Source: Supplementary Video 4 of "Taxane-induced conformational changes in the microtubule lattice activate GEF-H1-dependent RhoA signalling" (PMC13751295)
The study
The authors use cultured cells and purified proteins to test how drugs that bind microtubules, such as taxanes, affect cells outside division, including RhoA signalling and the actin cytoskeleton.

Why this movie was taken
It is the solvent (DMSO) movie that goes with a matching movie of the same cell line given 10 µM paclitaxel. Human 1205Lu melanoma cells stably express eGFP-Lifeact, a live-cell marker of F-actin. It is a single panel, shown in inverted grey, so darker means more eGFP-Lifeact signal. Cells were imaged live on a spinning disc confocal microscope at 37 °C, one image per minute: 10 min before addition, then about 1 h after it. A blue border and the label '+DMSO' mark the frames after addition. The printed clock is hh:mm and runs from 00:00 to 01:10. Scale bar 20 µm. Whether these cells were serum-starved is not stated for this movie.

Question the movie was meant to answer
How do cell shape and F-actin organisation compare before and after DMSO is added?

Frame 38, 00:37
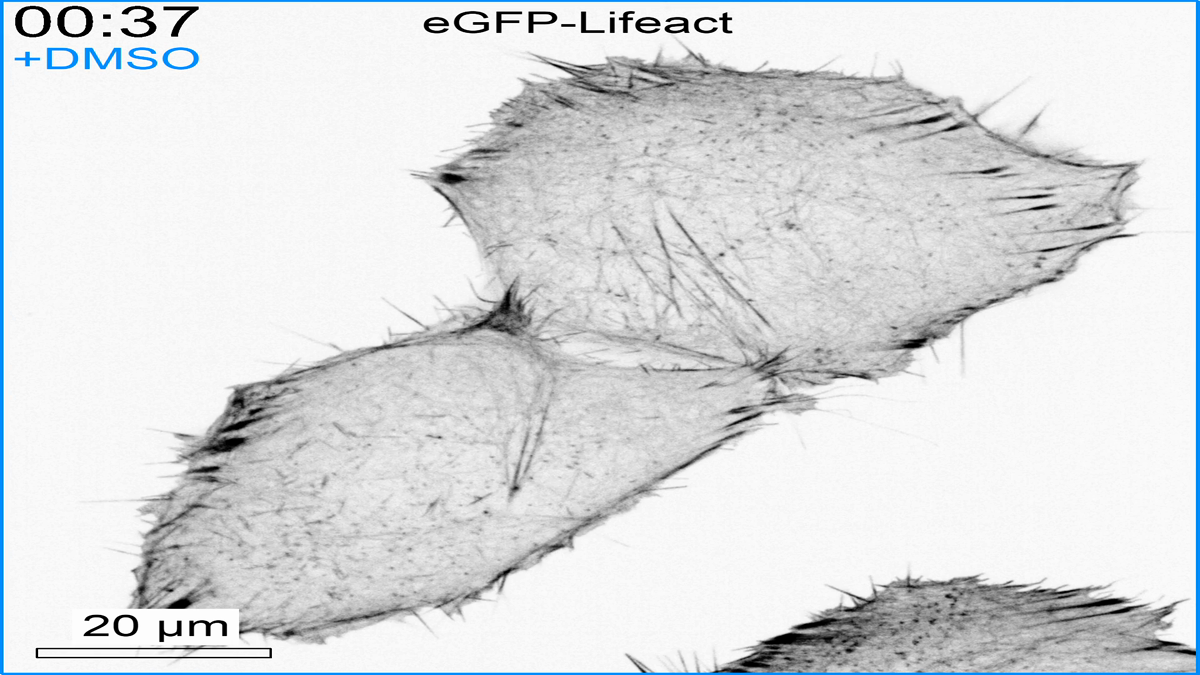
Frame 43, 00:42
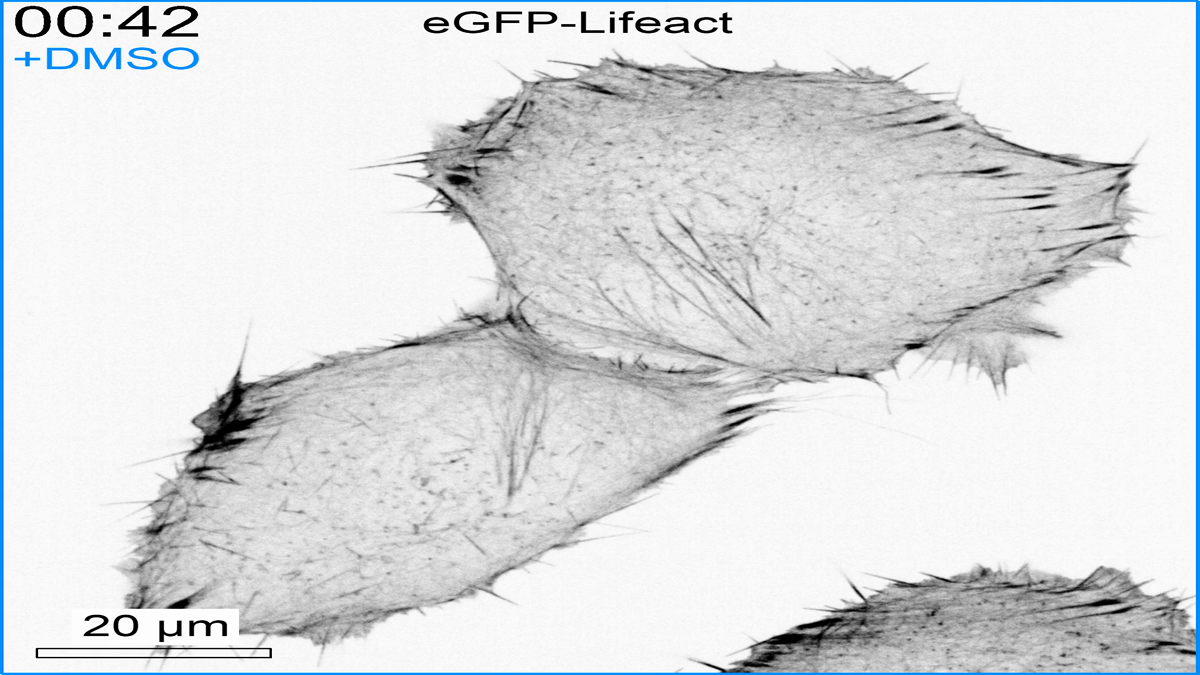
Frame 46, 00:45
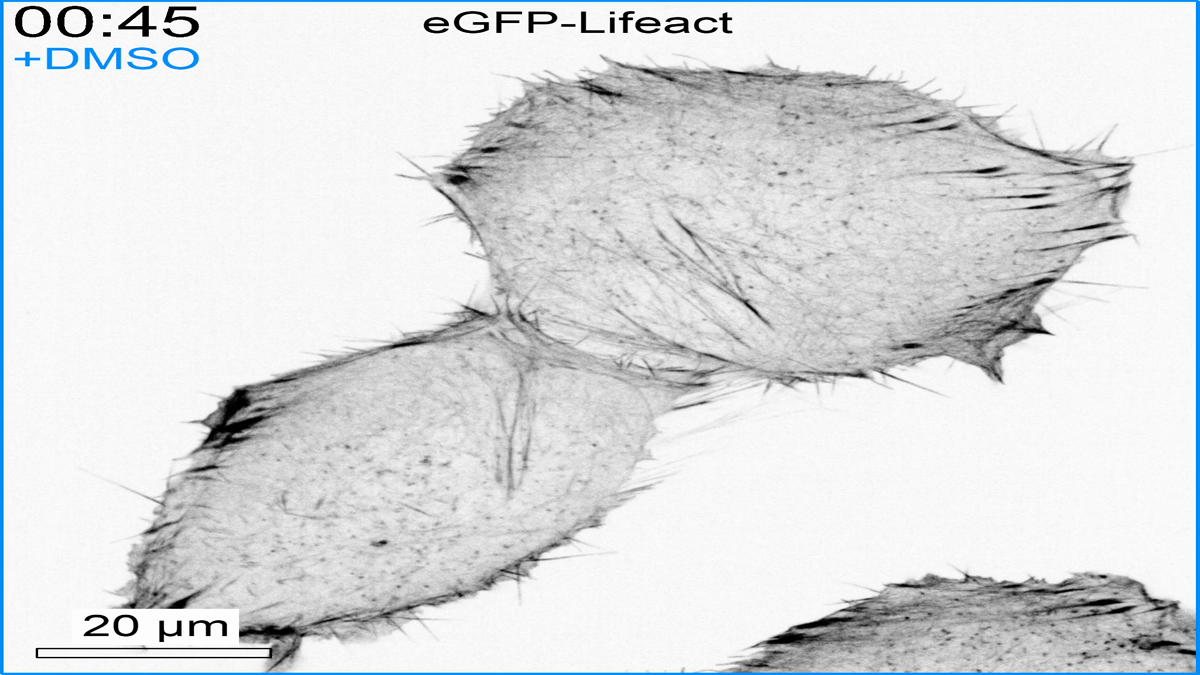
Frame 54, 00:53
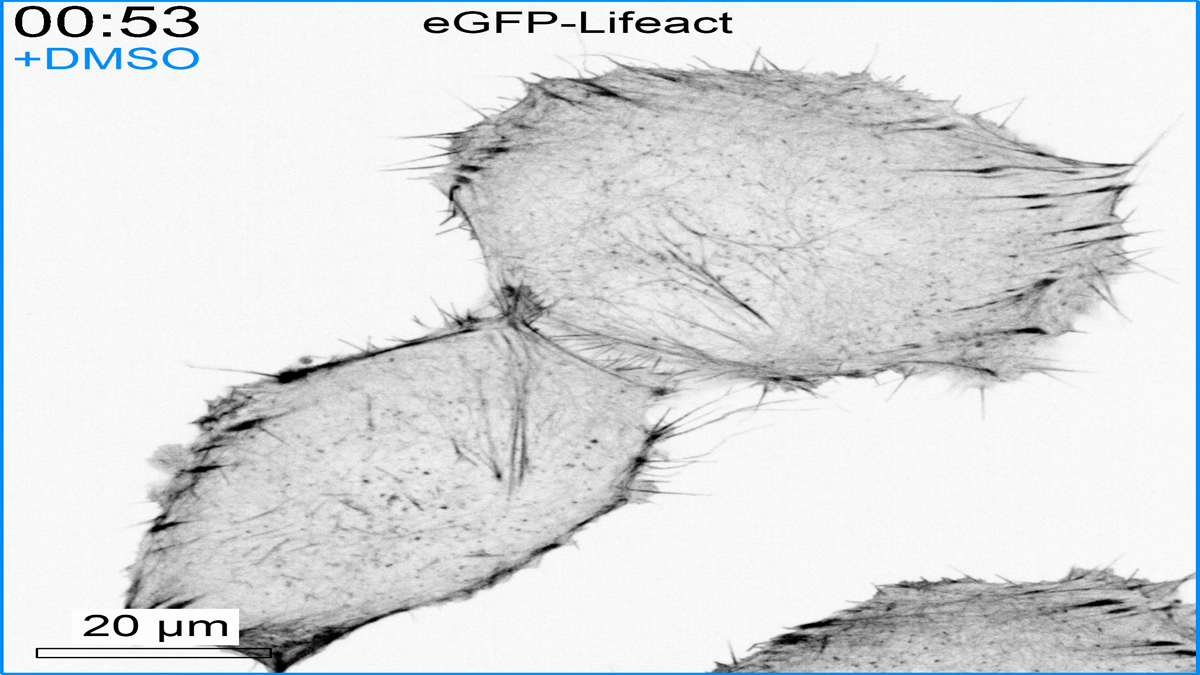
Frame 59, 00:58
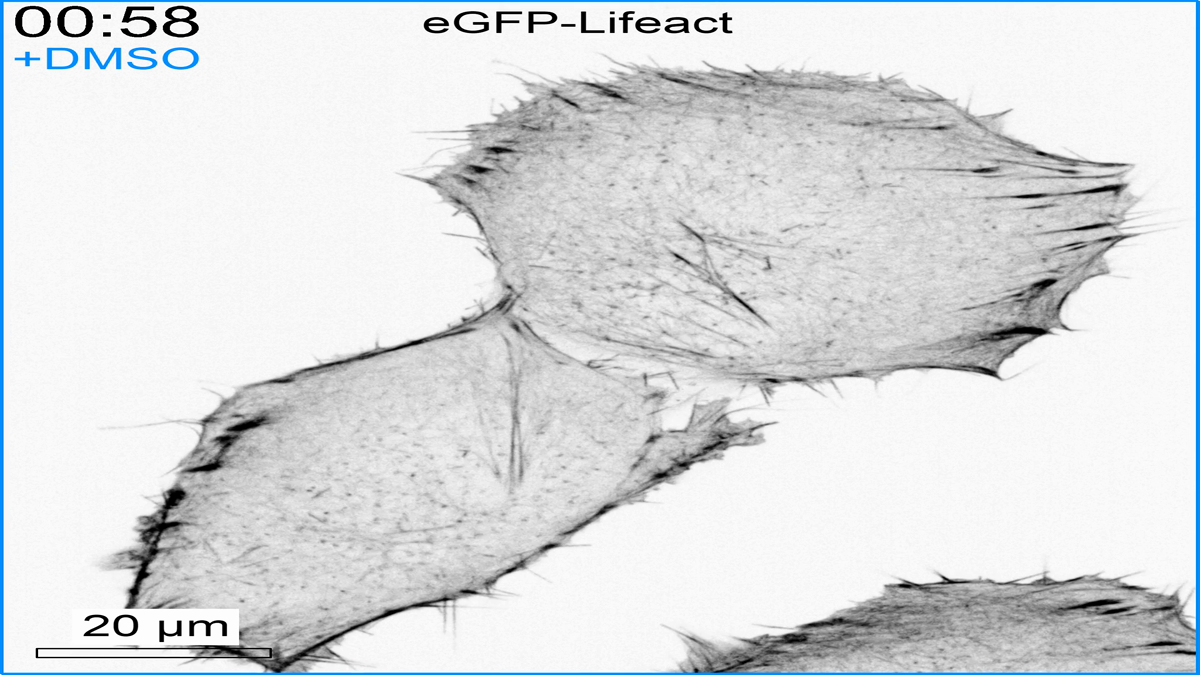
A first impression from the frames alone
A dominant actin-rich focus appears at one place after another around the lower cell's edge. Seen: the densest marginal F-actin sits at the outer shoulder around 00:32-00:45, at the far-end corner around 00:45-00:53, back at the shoulder at 00:55-00:56, partway down the outer margin by 01:00, along the side of the new protrusion at 01:02-01:04, and at the shoulder again at 01:06-01:10. As one site brightens the previous one usually fades. The notes treat these mostly as separate events. Inference: an excitable wave may circulate at the cortex, or sites may compete for a limited pool of actin or Rac/Rho activators. Overlap with the contact burst at 00:32-00:34 shows that exclusion is not complete.

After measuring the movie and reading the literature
Edge actin flares follow local protrusions, not circulating waves
In one movie of two touching melanoma cells, dense actin patches flare at one place after another on the edge, usually where a thin protrusion had grown zero to a few minutes earlier, and they neither circle the cell nor reliably switch each other off.

The first reader saw one dense actin patch after another around the lower cell's edge and suggested a circulating excitable wave or competition for a shared pool. The tests against my own reading come first: the protrusion-to-actin lag described below was absent in both other movies measured (0 of 2), and whether the edge retracts as a patch brightens was not tested.

The order of sites is real. Dense Lifeact area is greatest at the shoulder in frames 29-49, then at the far corner with the shoulder alternating, then at the outer margin (59-61), the new right-hand protrusion (62-70) and the shoulder again (71). Exposure and background are steady. But 'dominant' is too strong: the leading site holds over half the total in 10 of 40 frames, and the shoulder stays almost as dense as the corner through the corner's peak. Flares also occur before frame 32, and the label and frame edge hide part of the corner.

A circulating wave is not supported. Streaks are mostly flat and the visiting order doubles back. One patch does shift from shoulder to outer margin in frames 56-62. Over the whole movie the lower cell shows lag asymmetry above shuffled data at 3 of 4 offsets, but it comes mainly from early frames, when the tip slides through fixed bins; it is not significant in frames 36-71, and the upper cell shows none.

Competition is weakly suggested at best. With the reader's sites and window, summed dense area varies less than independent sites would (p about 0.02). This weakens in the whole movie (p about 0.1), when any one of four sites is dropped (p = 0.06-0.24) and with random partitions (median p 0.06); frames 1-35 show none. A strict handoff would have been detected in 60 of 60 simulations.

What the pixels support better is local. In 2 of 2 cells, area leads dense actin by about 1 min (1-2 in the upper), at four thresholds and when only dim pixels count as area. In the lower cell about 38 of 45 bursts have a nearby extension, many simultaneous; in the upper only about 31 of 64, no better than the best shifted control. Four episodes show it by eye. Ruffling or collapse is inferred; contraction, thickness and focus are untested.

The source paper says only that DMSO made no striking difference. Repeated protrusion and collapse with actin bundling on retraction is established, as is a Rac-then-Rho sequence. This is ordinary edge behaviour.

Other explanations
1. Wave circulating round the cortex (~4%). For: one shoulder-to-outer shift in frames 56-62 and a whole-movie asymmetry above shuffled at 3 of 4 offsets in the lower cell. Against: no ordered path (shoulder, corner, shoulder, outer, tip, shoulder); mostly stationary streaks; not significant in frames 36-71 on either segment; absent in the upper cell at 4 of 4 offsets. A short lateral wave in that one episode remains possible.
2. Competition for a limited actin or Rac/Rho pool (~12%). For: with the first reader's sites in frames 32-71, variance of the summed dense area is 0.36 of the sum of site variances, p=0.024 (0.004-0.042 across thresholds). Against: window and sites were chosen after seeing the flares. Whole movie p=0.08-0.10; adding the contact p=0.10; dropping shoulder, tip, corner or outer margin gives p=0.24, 0.14, 0.10, 0.06, while dropping the side leaves 0.011; random partitions median p=0.06, 37% below 0.05. Frames 1-35 median p=0.245. Upper cell 0.07 in frames 32-71 (fixed sites p=0.041), but over the whole movie its ratio is 1.34, i.e. co-variation if anything. Frame-to-frame changes p=0.19. A simulated perfect handoff was detected in 60 of 60 runs, 3% false positives: strict handoff is rejected, weak competition is not. Pool size was never measured.
3. Thickness or focus: a fold or ruffle rising in one confocal plane looks darker without more F-actin per volume (~14%); the movie cannot separate it, and it can coexist with the main reading.
4. Display or bleaching artefact (~2%): steady background and cell grey.
5. DMSO effect (~3%): edge flares of similar size occur before or just after addition; there is no untreated control.

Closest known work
Nearest, PMC3914813 (passages opened), Formation of Transient Lamellipodia: lamellipodia repeatedly appear and retract in all directions; whole-lamellipodium cycles of about 10 min; actin bundles form during retraction; it cites epithelial and melanoma work and perimeter-travelling protrusions. Same: repeated protrusions followed by dense actin. Differs: a model, not 1205Lu. Left as new: only the cell line and a rough 0-2 min lag in two cells.
PMC10724141 (passages opened): Rac high during protrusion, Rho follows during retraction (>470 s). Differs: GTPase sensors, longer delay.
PMC4766498 (passages opened): Lifeact with Rho GTPase sensors in drug-pulsed REF52 edges. Differs: forced events.
PMC7380942 (passages opened): GTPase waves from front to rear in MDA-MB-231; multiple competing lamellipodia under ROCK inhibition. Differs: waves along the cell body, not round the rim.
PMC12752515 (abstract only): Rap2 on retracting lamellipodial ruffles.
PMC6413885 (abstract only): propagating cortical waves organise protrusions; no such ordered wave is found here.

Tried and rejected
Circulating band by neighbour-lag asymmetry: whole-movie signal in the lower cell, but not in late frames and not in the upper cell; rejected, with an injected band as positive control. Handoff by variance ratio, mean correlation, minimum pair correlation and co-activity: not robust; strict handoff rejected with simulated positive control. Per-frame display normalisation: not seen. Self-counting of dense pixels as area: dim-pixel area keeps the lag. Lag in HT1080 and MDA movies: peak at zero, no positive asymmetry. Two-end trade-off: HT1080 r -0.21, MDA 0.17 to -0.02 after detrending, weak. Not run: edge velocity against dense area; 1205Lu pre-paclitaxel frames.

